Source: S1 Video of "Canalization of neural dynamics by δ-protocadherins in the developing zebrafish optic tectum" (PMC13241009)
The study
The authors show moving gratings to 6-day-old zebrafish larvae, record neural activity in the optic tectum by in vivo two-photon calcium imaging, and compare wild type with mutants lacking the cell adhesion molecules Protocadherin-19 or Protocadherin-17.

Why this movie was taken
It is the wild type example of the raw recordings. The larva, unanaesthetised and held in agarose, carries Tg(elavl3:H2B-GCaMP8s), a calcium sensor in the nuclei of neurons (greyscale, brighter when calcium rises). Gratings were shown to the right eye (top); the left half of the tectum, analysed later, is the bottom half of the tectum in the view. Each stimulus set has 12 directions in 30° steps, each 5 s on with 10 s of grey between, and is shown three times with 50 s between sets. Single plane of 7 (10 µm apart), 1 s intervals, 735 s; motion corrected, brightness and contrast adjusted. About half of the 735 frames in the file are distinct. No clock, stimulus marker or scale bar is evident in the frames supplied.

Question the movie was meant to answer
Where and when does the calcium signal change in the tectum during the recording, and how do the two halves and the repeated presentations compare?

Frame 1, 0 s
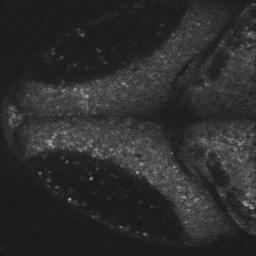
The optic tectum is the larva's main visual centre. Retinal axons cross the midline, so the right eye drives mainly the left tectum, the lower half here. They end in the neuropil on dendrites of periventricular neurons, whose cell bodies pack the two long bands flanking the midline. The sensor is confined to nuclei, so those bands glow while the synapse-rich neuropil stays dark apart from scattered nuclei within it and along its outer margin, probably superficial interneurons. The hindbrain end, probably cerebellum, lies behind the tectum.

When input makes a neuron fire, calcium enters and spreads to the nucleus, so H2B-GCaMP8s reports spiking indirectly and with some smoothing. Gratings moving in 12 directions will test which tectal neurons respond, and whether they do so again on each repeat.

At this moment the tectum shows a dim, broad baseline with a few brighter nuclei, many near the neuropil border, where other work places the more mature neurons. The left band looks somewhat brighter than the right, but so does the left hindbrain, so a tilted plane or uneven sensor level could explain it. One frame cannot separate activity from resting brightness; later changes in the same nuclei will.

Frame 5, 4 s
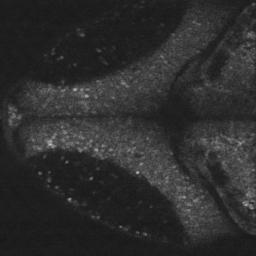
The tectum stays close to its resting state: neither cell-body band brightens as a whole, and the brightest nuclei at 0 s, such as the cluster at the anterior neuropil border of the left tectum, are mostly still bright. Light that steady over 4 s probably reflects resting calcium or high sensor content more than brief firing.

The one candidate for activity is in the right tectum, where one or two nuclei in a short row at the anterior neuropil border brighten gradually. A rise over seconds would suit calcium building up in a nucleus after a few spikes, perhaps spontaneous. However, faint nuclei also appear in both neuropils, and the cleft between right tectum and hindbrain changes shape by 3 s, so the unanaesthetised larva probably moved slightly in depth, bringing different cells into the plane.

The left tectum, the main target of the stimulated eye, shows no coordinated response, as expected if no grating has yet appeared, though the stimulus timing is not visible.

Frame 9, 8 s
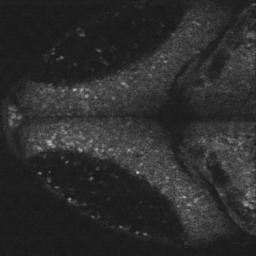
The tectum still shows no population response, and neither cell-body band brightens as a whole. The left anterior cluster stays bright and steady, which supports reading it as resting signal. The nucleus at the middle of the left neuropil border is different: it has gained about 15% since 0 s, so its calcium may be building up slowly.

Between 6 and 7 s a few scattered nuclei become clearer in the middle and posterior right band. In the left band several nuclei, including one in the posterior part, step up by 6 s and remain raised at 8 s. Sparse spontaneous firing could do this. However, the tissue around the cleft and the left hindbrain changes its outline at the same step, so a small depth shift may have brought some of these cells into the plane.

In the right tectum's anterior row, one nucleus dims at that step while its neighbours stay bright. Nuclear calcium usually clears over seconds, so such an abrupt drop also suits movement, which weakens that row as evidence for activity.

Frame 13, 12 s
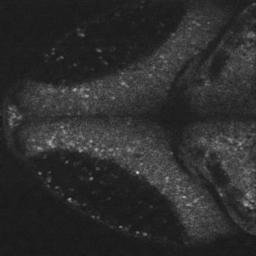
The tectum still behaves as a resting population: no group of nuclei in either cell-body band brightens together, and the left tectum gives no sign of a shared visual response by 12 s. The single nucleus at the middle of the left neuropil border does not just hold its brightness. It has climbed by about a quarter since 0 s, which suits a slow calcium rise in an active neuron, although a small change of depth could add to it.

The best candidate for a brief event is one neuron just inside the left band's neuropil border, whose nucleus is faint at 8 s, clearer by 10 s and still visible at 12 s. A few spontaneous spikes could leave nuclear calcium raised for that long, but one modest rise cannot prove it.

In the right tectum's anterior row, a nucleus beside the two brightest reappears by 10 s, then the row blurs at 11 s as the left anterior cluster dims and the hindbrain outline changes. Such simultaneous changes in separate regions fit another slight depth movement better than coordinated firing.

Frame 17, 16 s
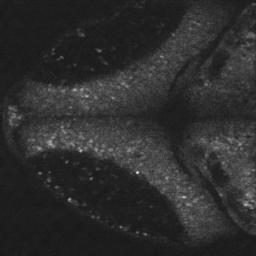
The left tectum remains near rest through 16 s, but the right tectum does not stay quite still. Its middle band brightens slightly between 14 and 16 s, with several scattered nuclei rising together while the left band does not follow. Local spontaneous activity could do this. The larva probably also shifts a little in depth near 14 to 15 s, when the outer margin of the right tectum sharpens and a faint nucleus emerges in the right neuropil, so refocusing may contribute.

In the left tectum, one nucleus at the neuropil border behind the anterior cluster is dimmer at 12 s and bright again by 14 to 16 s. It was equally bright at 10 s, so this is a fluctuation in an already bright cell and not a clear new burst of firing.

A nucleus just inside the left border, probably the earlier candidate, fades after 12 s. That would fit calcium clearing after a few spikes, though refocusing could equally explain it. No shared visual response has appeared in the target of the stimulated eye.

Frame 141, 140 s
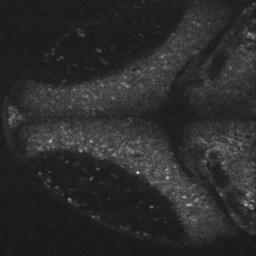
The left tectum starts to answer the gratings. Between 64 and 66 s many neurons in its middle band, and fewer behind, brighten together. This first response is the strongest, peaks near 68 s and fades over about 10 s. Further joint rises follow about every 15 s, near 81, 96, 111 and 126 s, and another is beginning at 140 s. This matches the grating cycle, with right-eye axons driving left-tectal neurons. Later responses are smaller, probably through adaptation, and partly different neurons brighten each time, as expected if direction matters.

The right band shows no rise locked to this rhythm; its middle part only stays slowly raised from about 16 s to beyond 90 s. The response spares most of the anterior left band and the far posterior end, perhaps because retinal input is mapped across the tectum. The left anterior cluster and right anterior row dim, the cluster mostly before the first response, so slow activity, bleaching or plane drift may contribute.

Both sides of the hindbrain also brighten together near 30 and 85 s and fade over several seconds. Both tectal bands do not follow, so this is probably separate, spontaneous activity.

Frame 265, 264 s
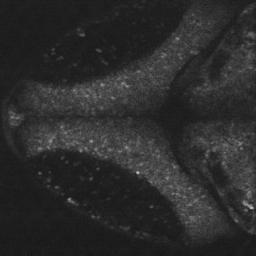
The left tectum keeps responding every 15 s, with joint rises near 142, 157, 172, 187, 203, 217 and 232 s. Together with the five before, that makes twelve, one complete set of directions. The neurons then fade to a low, even baseline by about 246 s and give no further population response up to 264 s. This quiet stretch therefore fits the pause after the first set: without gratings, left-tectal neurons stop firing together and their nuclear calcium clears.

The responding group shifts along the left band from one grating to the next, so different directions probably recruit partly different neurons. The right band again shows no rise locked to the rhythm, only occasional local brightening, such as in its middle part near 146 to 152 s.

The hindbrain brightens on both sides near 146, 200 and 257 s, each time fading over several seconds. The last of these falls in the pause, so gratings are not needed to produce it. After the event at 200 s the hindbrain settles at a lower level on both sides by about 220 s, perhaps partly through depth drift, since its outline changes too.

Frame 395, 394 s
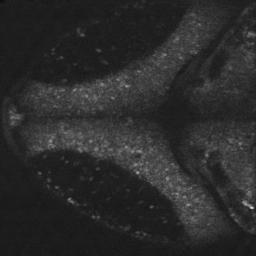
The left tectum stays quiet until 294 s, then jumps into a second set of responses at 296 s, 230 s after the first set began. Joint rises follow every 15 s, the latest from about 386 s and falling by 394 s, which makes seven. The opening response is again the largest of the set but smaller than that at 66 s. A 50 s pause therefore restores only part of the strength, if adaptation is the cause; bleaching and drift may also lower it.

The same neurons tend to return: the pattern of brightened nuclei at each position in this set resembles the pattern at the same position in the first set more than at other positions. That suggests the directions come in the same order and drive matching groups.

The right band does not follow the gratings. One compact group at its anterior neuropil border brightens strongly from about 352 to 366 s, starting before the left response to that grating. This suits a spontaneous tectal assembly, which other work describes as compact groups (PMC6021757).

The bright nucleus at the middle left border also rises slightly with the gratings, by about 8%. Both hindbrain sides brighten near 315 and 375 s.

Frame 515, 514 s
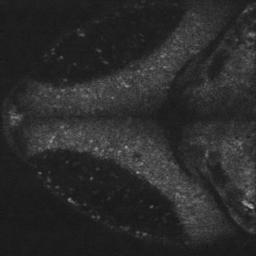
The left tectum finishes its second set and falls quiet. Joint rises continue near 402, 417, 432, 447 and 462 s, which brings this set to twelve. The neurons then fade, and by about 484 to 496 s the middle and posterior band is at its lowest so far, as expected in the pause without visual drive.

A small, separate rise appears at 498 s in the middle and posterior left band and fades over the following seconds. It comes after the band had already reached its low point, so it is new activity and not leftover calcium. It could be spontaneous or follow an unmarked change in what the eye sees; mutant larvae recorded in the same way also brighten at this time, which favours a shared cause. No full grating response follows by 514 s.

The right band shows no rise locked to the gratings and also dims between about 494 and 514 s, so bleaching or plane drift probably adds to the low level. The left anterior cluster is streaked at 514 s, which fits slight depth movement better than firing. The hindbrain brightens on both sides near 456 s, and more weakly near 512 s.

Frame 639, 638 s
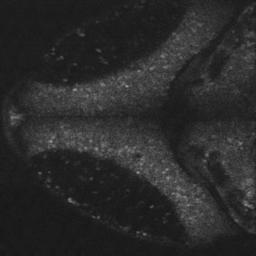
The left tectum answers the third set. Its middle and posterior neurons jump together between 524 and 526 s, 230 s after the second set began, and rise again every 15 s. The eighth response starts near 632 s, is highest at about 632 to 634 s and eases by 638 s. As before, the opening response is the largest of its set, but it is weaker than the openings of the first two sets. Adaptation is likely, with bleaching and drift as other contributors.

The groups of left nuclei that brighten again match those at the same position in the earlier sets better than those at other positions. Left-tectal neurons therefore respond selectively and repeatably, probably because each position is one grating direction shown in a fixed order.

The right band shows no rise locked to the gratings, so drive from the right eye through crossed axons remains the best explanation. Some right neurons brighten together near 560 s, without repeating at the same point of the other sets, probably spontaneous activity. The hindbrain brightens on both sides near 570 and 618 s. The left anterior cluster changes between streaked and rounded forms, consistent with slight movement.

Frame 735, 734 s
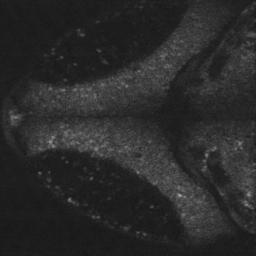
The left tectum completes the third set and then falls silent. Further joint rises appear near 647, 663, 678 and 692 s, the last of twelve. No response follows near 705 s, where a thirteenth would fall, and the middle and posterior band fades to its lowest level by about 720 s. Calcium probably clears from the nuclei once visual drive stops. A striped brightening of the posterior left band at 684 s falls between grating onsets and looks like a movement of the larva, not a visual response.

The right tectum has a brief group brightening of its own near 702 s, after the last left response, which fits spontaneous activity. It then dims too, so plane drift or bleaching probably contributes. The hindbrain brightens only weakly near 692 to 702 s.

One neuron in the posterior left band, near the neuropil border, stands out at 732 to 734 s while its neighbours do not. It may be firing spontaneously, but drift could also reveal it. The bright nucleus at the middle left border is now weaker.

Across the recording, responses locked to the gratings appeared only in the left tectum: three sets of twelve. The directions themselves cannot be named.

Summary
Retinal axons from the right eye cross the midline and synapse in the left tectal neuropil; in zebrafish larvae this projection is entirely crossed (PMC6884480). They excite periventricular neurons, whose firing raises nuclear calcium and so brightens H2B-GCaMP8s.

The left tectum was near rest until 64 s. It then gave three sets of twelve joint responses, 15 s apart, beginning near 65, 295 and 525 s. Each response peaked about 2 s after onset and faded over roughly 10 s. Between sets, and after the last, the left band fell quiet. The opening response of each set was the largest, and responses weakened from set to set, probably through adaptation together with some bleaching and drift.

The right band showed no rise locked to this rhythm, only local group activity at other times, such as its anterior part at 352 to 366 s. The hindbrain brightened on both sides about once a minute, independently of the gratings. Slight movement and slow depth drift altered single nuclei.

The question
Grating responses arose in the left tectum, opposite the stimulated eye. They were strongest in the middle of the band, extended into its posterior part, and spared most of the anterior band and the far posterior end. The right tectum was active, but not in time with the gratings.

The presentations repeat well. The rises match the known protocol of twelve 15 s cycles and a 50 s pause, and the three mutant recordings follow the same timing, so the start times are well supported although no marker shows them. Which left nuclei brighten is also repeatable: patterns at the same position in different sets are more alike (correlation about 0.6) than at different positions (about 0.4). This suggests that the same directions come in the same order and drive the same neurons. Which direction each position is cannot be read from the movie, and one plane cannot represent the whole tectum.

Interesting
1. The hindbrain brightened on both sides near 30, 85, 146, 200, 257, 315, 375, 456, 512, 570 and 618 s, also during pauses. The mutant larvae show similar two-sided events at other times, so they are not driven by the gratings. They could accompany swimming attempts or changes of behavioural state. Confidence that they are neural: moderate; in their role: low. Tail and eye recording during imaging would test this. The lasting dimming near 200 to 220 s is also two-sided, but drift may contribute.

2. The responses spared much of the anterior left band. Anterior tectum serves the frontal visual field and posterior tectum the rear (PMC7550190), so retinotopy could confine drive to neurons viewing the grating, or responsive cell types could be unevenly distributed. Confidence in the pattern is high, in its cause low. Moving small stimuli across the visual field while imaging all planes would test this.

3. A small left-tectal rise at 498 s fell in the pause. All three mutant recordings brighten at about the same time, which suggests a shared, unmarked event such as a change on the display. They also respond near 16, 36, 55, 268, 284 and 512 s, where this larva hardly does. Confidence that the 498 s rise is visual: moderate. The stimulus log would settle it, and more wild type larvae would show whether the difference is individual.

